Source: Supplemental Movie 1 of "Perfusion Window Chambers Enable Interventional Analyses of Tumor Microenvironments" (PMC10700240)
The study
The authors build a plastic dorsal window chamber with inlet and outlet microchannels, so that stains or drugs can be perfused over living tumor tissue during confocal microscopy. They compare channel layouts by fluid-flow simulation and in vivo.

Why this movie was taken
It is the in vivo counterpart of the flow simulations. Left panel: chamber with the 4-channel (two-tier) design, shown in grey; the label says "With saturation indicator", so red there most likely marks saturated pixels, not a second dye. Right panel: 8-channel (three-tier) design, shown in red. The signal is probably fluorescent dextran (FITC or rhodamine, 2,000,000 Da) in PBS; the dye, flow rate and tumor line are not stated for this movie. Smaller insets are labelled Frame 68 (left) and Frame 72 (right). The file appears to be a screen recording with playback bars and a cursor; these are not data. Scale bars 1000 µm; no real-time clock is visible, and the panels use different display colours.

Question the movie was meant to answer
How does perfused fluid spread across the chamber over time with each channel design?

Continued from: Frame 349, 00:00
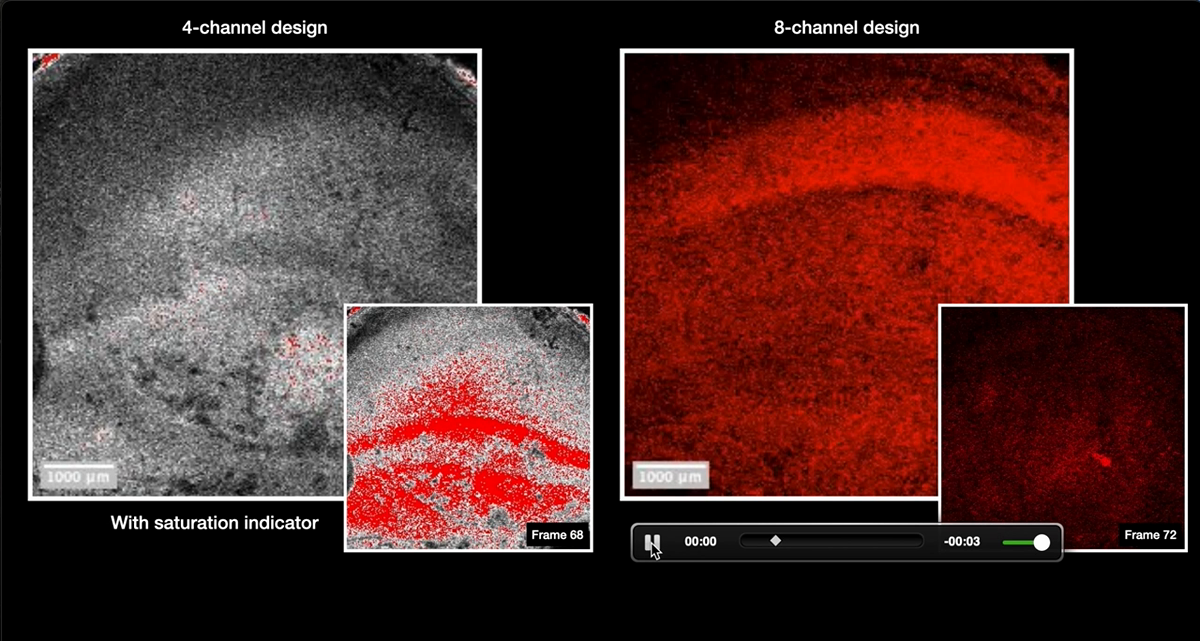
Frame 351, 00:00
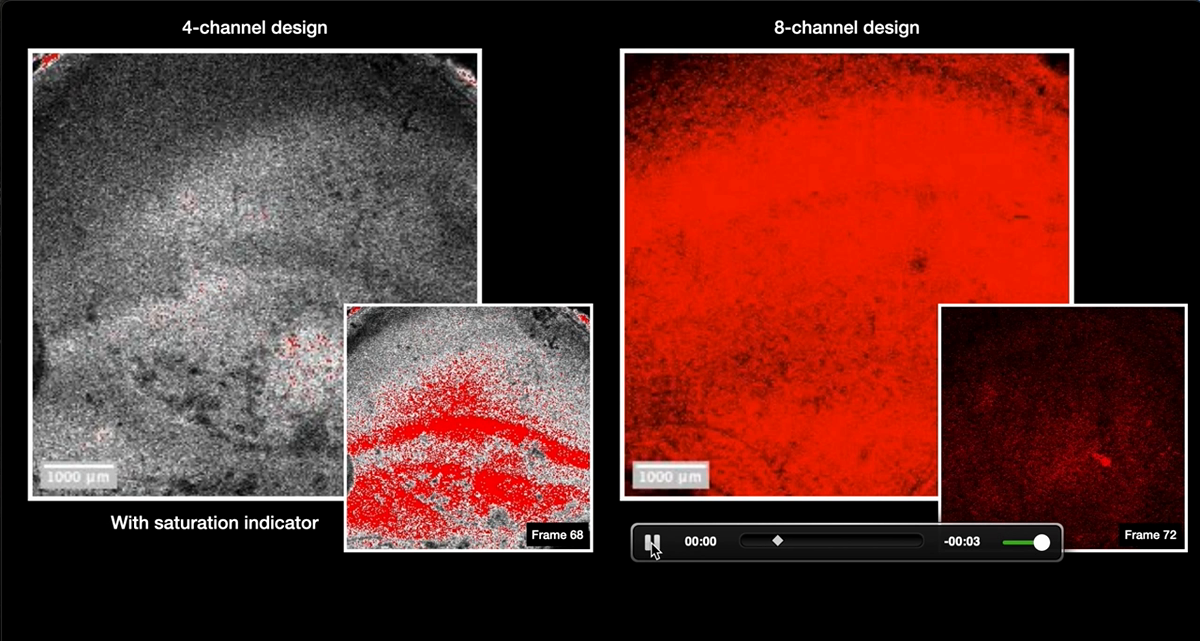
Tracer now fills nearly the whole fluid layer over the tumor in the 8-channel chamber. The arched stream and the dimmer tissue below it merge into one bright sheet in a very short stretch of the clip, far too broad a change for diffusion of so large a dextran, so bulk inflow is still delivering it. The upper margin brightens but lags, its far corner staying dark, and the lower tissue away from the presumed inlet stays mottled; both probably receive slower flow or lie under a thinner gap.

The dark strip has largely filled, leaving only faint patches along its line. It was therefore slow to fill rather than closed to fluid, which weakens my ridge explanation and makes displaced clear fluid or a shallow gap more likely. A spot about 0.25 mm wide, faintly visible before, stays dark in place, probably raised or absorbing tissue.

Coverage is now much more even than the arch suggested, though near-maximal display brightness may hide concentration differences. The 4-channel clip is unchanged.

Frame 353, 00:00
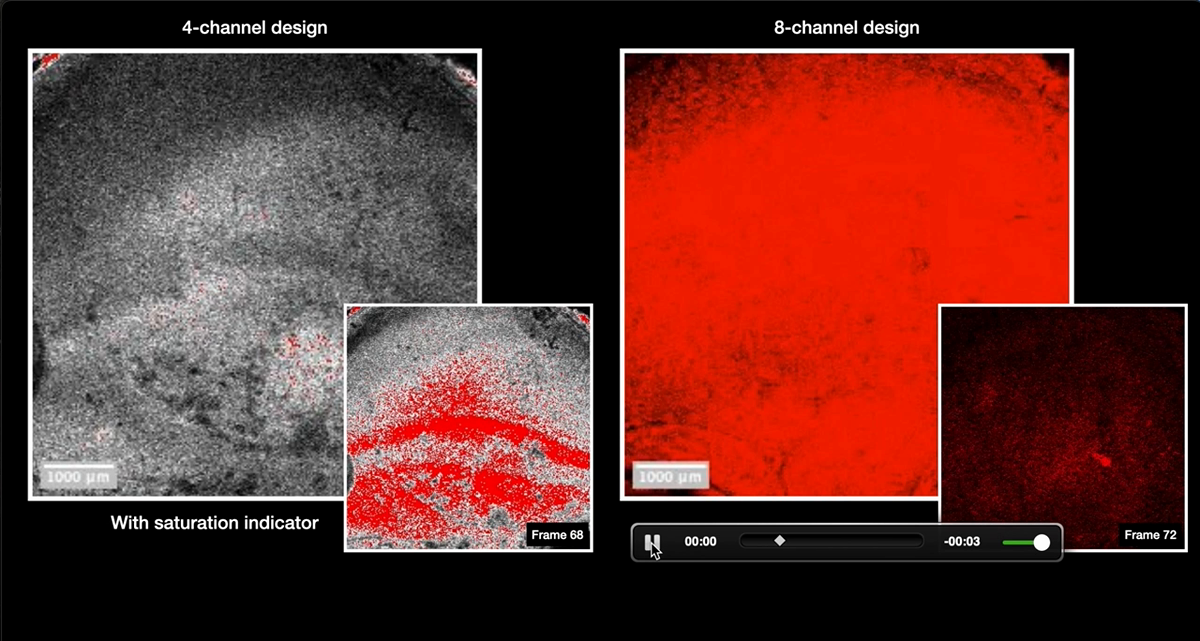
Tracer continues to fill the slowest parts of the fluid layer over the tumor in the 8-channel chamber, though most of the surface was already covered. The remaining dark strip disappears, and much of the mottled lower tissue brightens, leaving scattered specks and a few fine curved lines near the lower corner, probably folds or raised tissue. The bright sheet also edges a few tenths of a millimetre into the upper margin, but the far upper corner stays dark, so fluid there is probably nearly stagnant, very thin or outside the focal plane.

The dark spot shrinks to a faint, broken outline, so calling it fixed raised or absorbing tissue was too firm: a shallow pocket that exchanges fluid slowly fits as well, although display clipping could simply hide it.

Late filling of poorly reached tissue recalls the 4-channel chamber, but clipped brightness prevents judging which design delivers more evenly. The 4-channel clip is unchanged.

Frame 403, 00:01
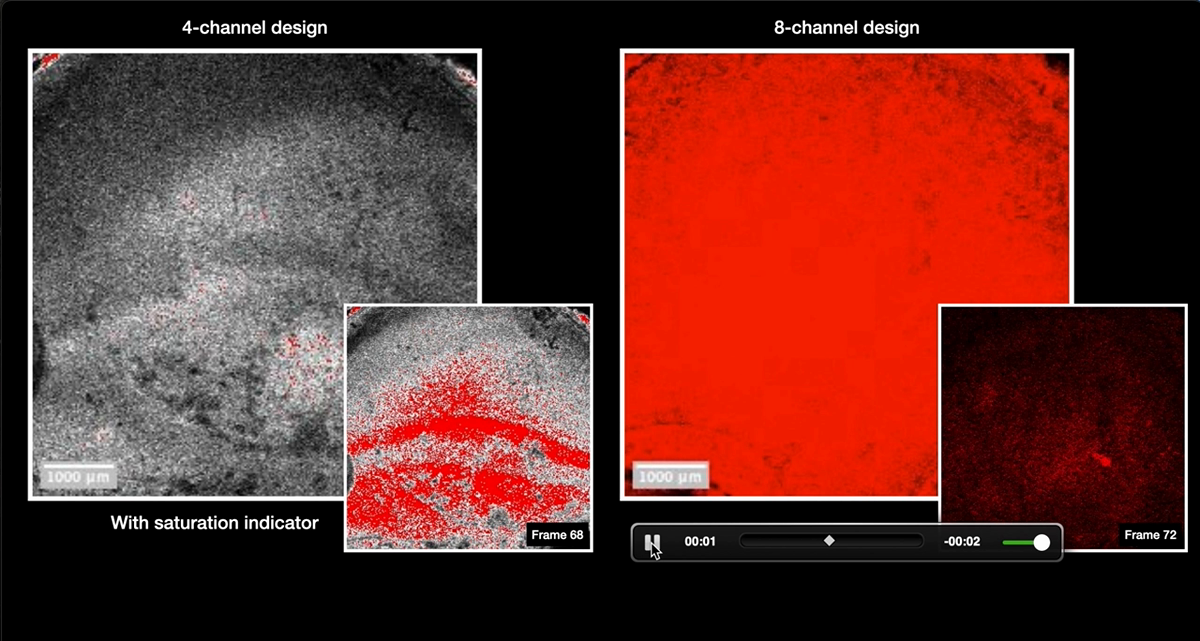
The 8-channel chamber reaches its fullest coverage and then probably starts to lose tracer. The mottled lower tissue fills almost completely, and most of the dark upper corner brightens. That corner therefore exchanges fluid slowly, and "nearly stagnant" was too strong. After a clipped plateau, fine dark speckling returns along the upper margin and down one adjacent side, while the centre and lower tissue stay bright.

This probably marks the first dilution by clear perfusate. The upper margin was among the last areas to fill and is now the first to dim, but that need not mean fast clearance: it may have held the least tracer or the thinnest fluid layer, so it would drop below clipping first. No clear front crosses the tissue, so a small focus shift remains possible.

The small dark spot nearly vanishes, then faintly returns in place, favouring a persistent shallow gap over raised tissue, partly hidden by clipping. The 4-channel clip is unchanged.

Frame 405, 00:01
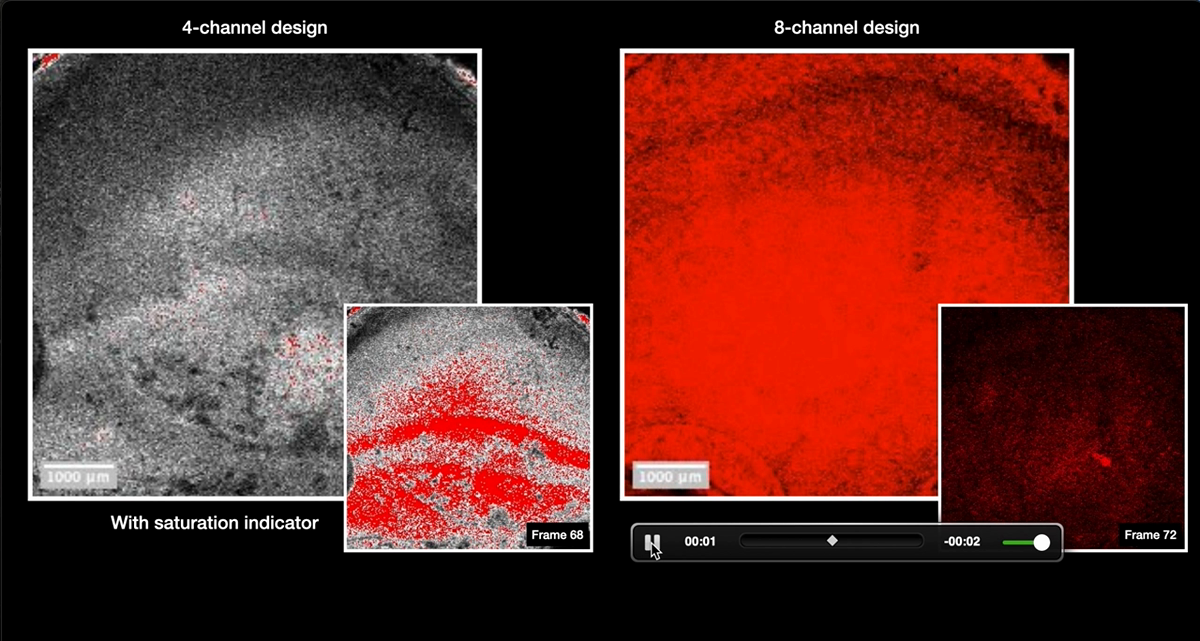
Tracer loss is now clear in the 8-channel chamber, and it follows an arc. The fine speckling along the upper margin deepens into a dim, arched zone about 1-1.5 mm wide that curves down one side of the tissue, while the centre and most of the lower tissue remain clipped. Clear perfusate probably dilutes the dye fastest along this path. It partly overlaps the early arched stream, but its darkest line lies about 1 mm farther toward the upper margin, so inflow and clearance do not follow exactly the same route. The centre may be diluting too, hidden by clipping.

A brighter rim persists outside the arc, including most of the late-filling upper corner. My note that the upper margin dims first was therefore too broad: the loss is strongest just inside it, and the corner looks last in, last out, as in the 4-channel lower tissue. A focus shift over domed tissue could also produce an arc.

The dark spot sharpens in place, with a faint streak above it, and fine curved lines return in the lower corner, which fits shallow gaps or folds holding less dye. The 4-channel clip is unchanged.

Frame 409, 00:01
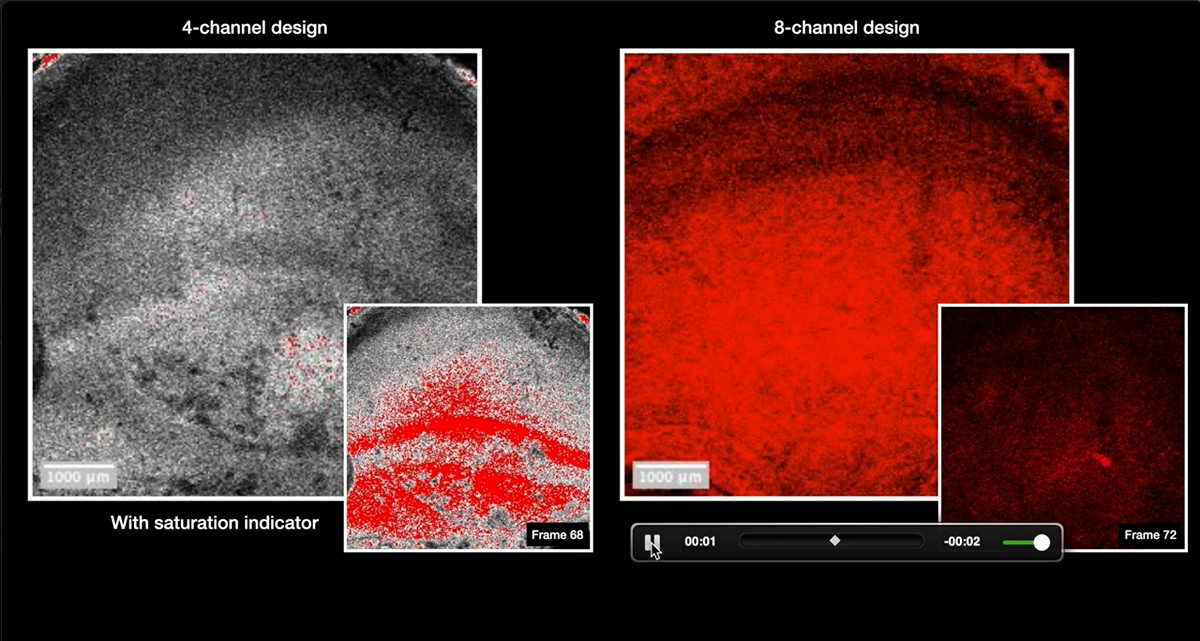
Washout spreads through the fluid layer over the tumor in the 8-channel chamber. The dim arc deepens and extends across the whole field to both lateral margins. It first resolves into two darker strands with a brighter strip between them, which then largely merge. Clear perfusate probably enters as neighbouring laminar streams that dilute the tracer between them, though ridged tissue could also produce the strands.

The arc's inner edge sharpens with little inward advance, so the centre still clears more slowly. Even so, fine gaps now break up its uniformly bright signal, and the lower margin grows more mottled. This supports the earlier suspicion that clipping hid dilution there. Progressive, unequal loss fits washout better than a single focus shift, without excluding one. The outer rim stays brighter, as expected for slow exchange.

The dark spot blends into a vertical streak nearly 1 mm long, so it is probably part of a shallow groove or fold, not an isolated pocket. The 4-channel clip is unchanged.

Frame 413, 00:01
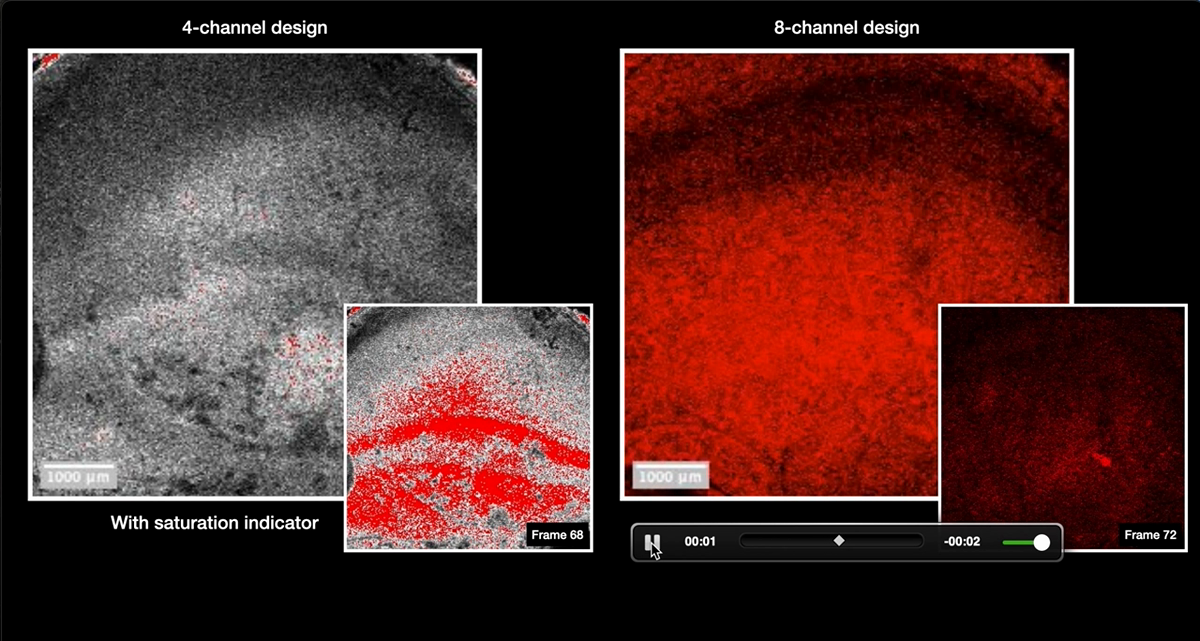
Washout in the 8-channel chamber now reaches the central tissue, where clipping had hidden any loss. The uniform bright sheet breaks progressively into a coarse mottle and dims overall, leaving the strongest signal in the centre and lower centre. The dim arc also darkens, and its inner edge softens and creeps a few tenths of a millimetre inward, so the sharp edge I described was partly produced by clipping. Clear perfusate probably mixes into the dye across most of the layer while still following the arc preferentially. Fading without a moving front could also include a slow focus shift.

The outer rim thins between the corners, but the upper corners stay brighter than the arc, consistent with slow exchange there. The groove-like streak loses contrast, leaving mainly its dark spot, as the surrounding tracer falls toward its level. Curved lines in the lower corner become clearer, probably folds with less fluid above them. The 4-channel clip is unchanged.

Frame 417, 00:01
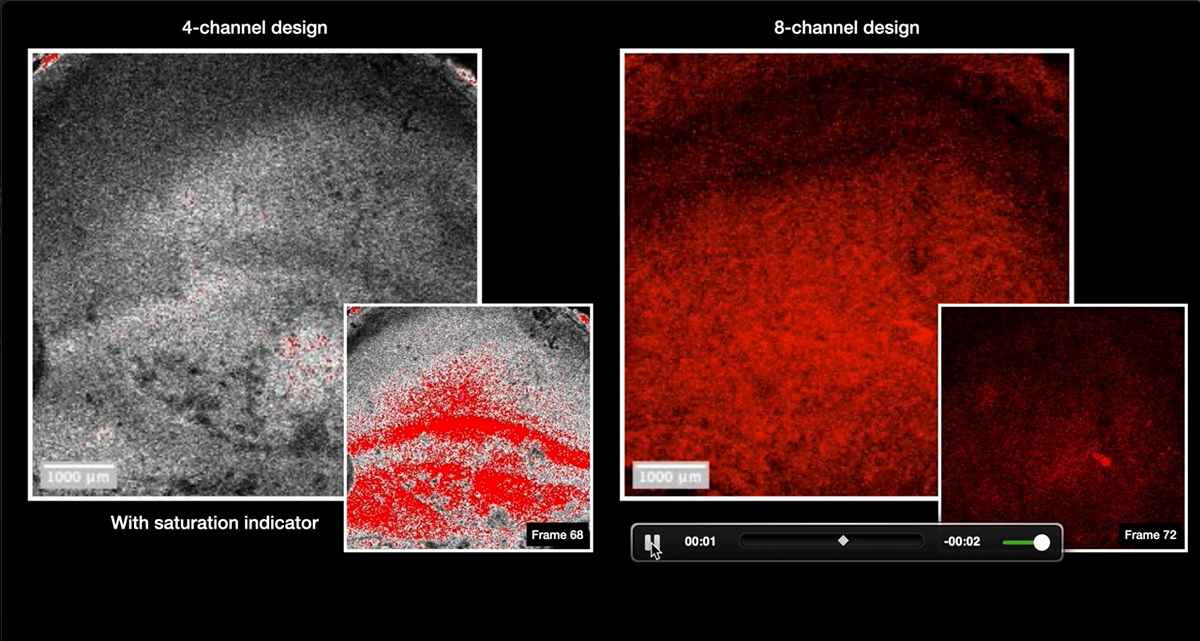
Washout continues across the whole fluid layer over the tumor in the 8-channel chamber, and the bulk of the tracer is now thinning rather than just its edges. The central sheet dims steadily and its mottle spreads, leaving the strongest signal in the centre and lower centre. The arc darkens further, with little inward advance of its edge, so clear perfusate probably still follows that path while mixing more slowly into the centre. The rim also fades, though the upper corners remain brighter than the arc.

The compact streak re-emerges at its original place, as a small bright feature beside the central tissue. Its return while the surroundings dim argues against defocus as the main cause of this loss and favours real dilution. It is probably a fixed object, or dye trapped in a crevice that perfusate does not rinse well; uptake by cells is not shown.

The dark spot persists, but the lower-corner curves lose contrast as the tracer outlining them thins. The 4-channel clip is unchanged.

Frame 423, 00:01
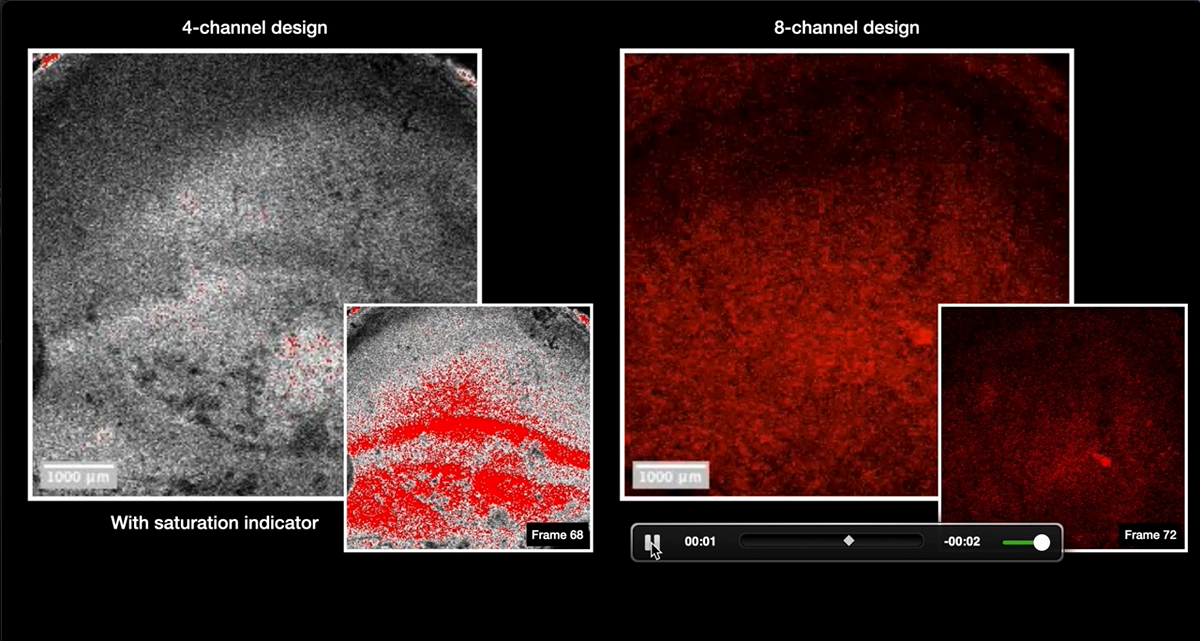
Washout is now draining the central fluid layer over the tumor in the 8-channel chamber. Signal falls steadily across the centre and lower tissue, leaving a dim, coarse-textured pool that is strongest in the middle. The dark arc also broadens a few tenths of a millimetre inward and its edge blurs, as expected if clear perfusate is mixing from the faster path into the slower centre, although general dimming alone would shift the apparent edge too. The upper corners have faded but remain slightly brighter than the arc.

The compact streak nearly holds its brightness while its surroundings fall, so it now stands out clearly. This further weakens defocus as the main cause. It also argues against photobleaching, unless the streak is unusually resistant. The dark spot loses contrast, but a faint groove-like line above it persists, fitting a shallow gap that held less tracer. The Frame 72 inset is dimmer and lacks this dark arc, so it does not record this stage of washout. The 4-channel clip is unchanged.

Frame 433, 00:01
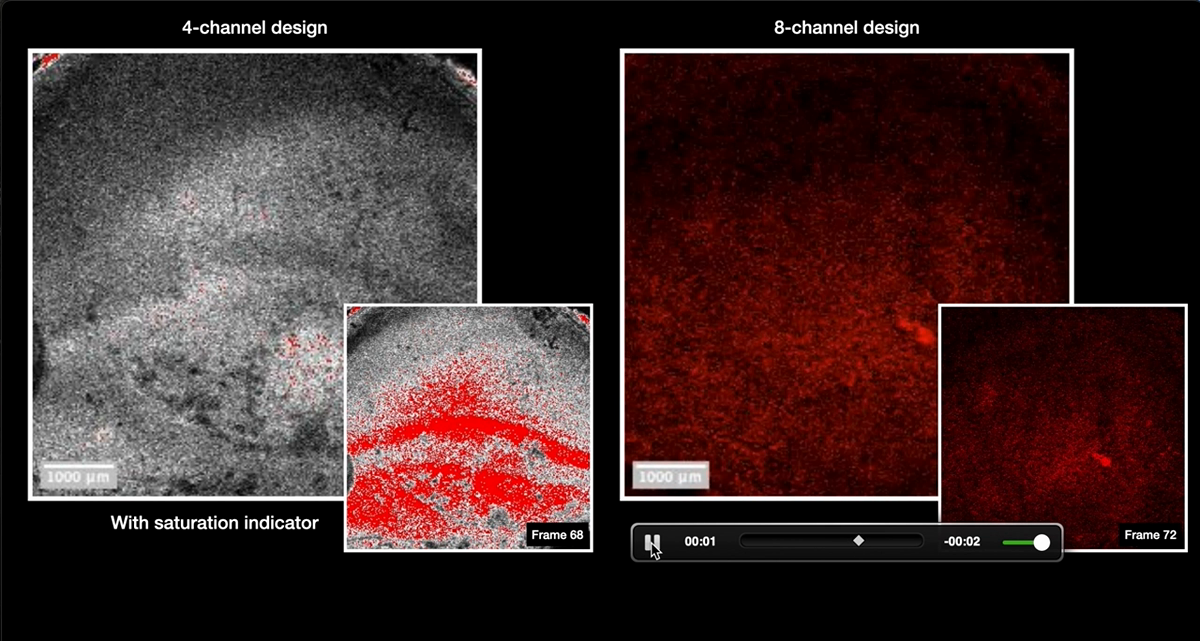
The fluid layer over the tumor in the 8-channel chamber moves into late washout, with the remaining tracer thinning steadily and without a sudden step. The dim arc loses its inner edge and merges into a broad, dark upper zone, while a weak, grainy pool remains over the centre and lower tissue. Clear perfusate has probably mixed well beyond its early path, leaving slower exchange below, although a deeper fluid gap there would also hold signal longer.

The upper corners have faded almost to the level of the arc while the central pool persists, so calling a corner "last out" no longer fits.

The compact streak now shows most of its roughly 0.5 mm length, because the tracer that masked it has thinned. Its sharpness continues to favour dilution over defocus. The dark groove beside it is barely distinguishable, as expected for a shallow gap once its surroundings lose dye. The 4-channel clip is unchanged.

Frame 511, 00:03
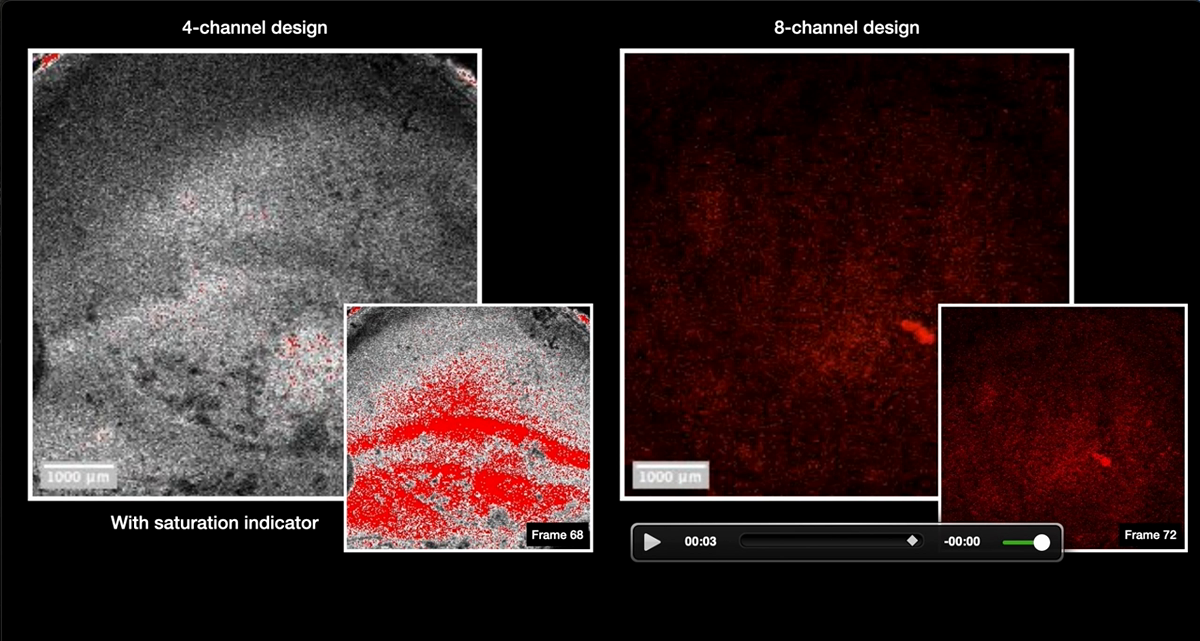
The 8-channel chamber finishes clearing most of its tracer, but two sudden rises interrupt the washout. The loss first slows almost to a plateau. Displayed signal then jumps by about a fifth over the centre and a dome of upper tissue, while the lower tissue does not gain. It fades and jumps by about a fifth again, now broadly and with a curved strand along the upper tissue. That strand follows the line where the washout arc was darkest, so the path that cleared fastest also refills readily, as expected where fast flow brings new or returned dye. The Frame 72 inset records this second rise. The 4-channel chamber also rebounded twice around playback 00:02, so a step common to both experiments, such as a repeated pulse or pump restart, is plausible.

The compact streak and a small lateral patch brighten at the first rise but the streak does not at the second. Soft tissue may therefore have moved back toward the focal plane at the first, while added dye explains the second better.

Signal then declines and levels off as the clip ends, so the final stillness does not show that flow stopped. What remains beside the streak and in the lateral patch resembles the pattern before the bolus, probably autofluorescence or dye held in crevices. Both chambers fill and largely clear, each with slow regions; differing displays and unknown flow rates prevent ranking the designs.

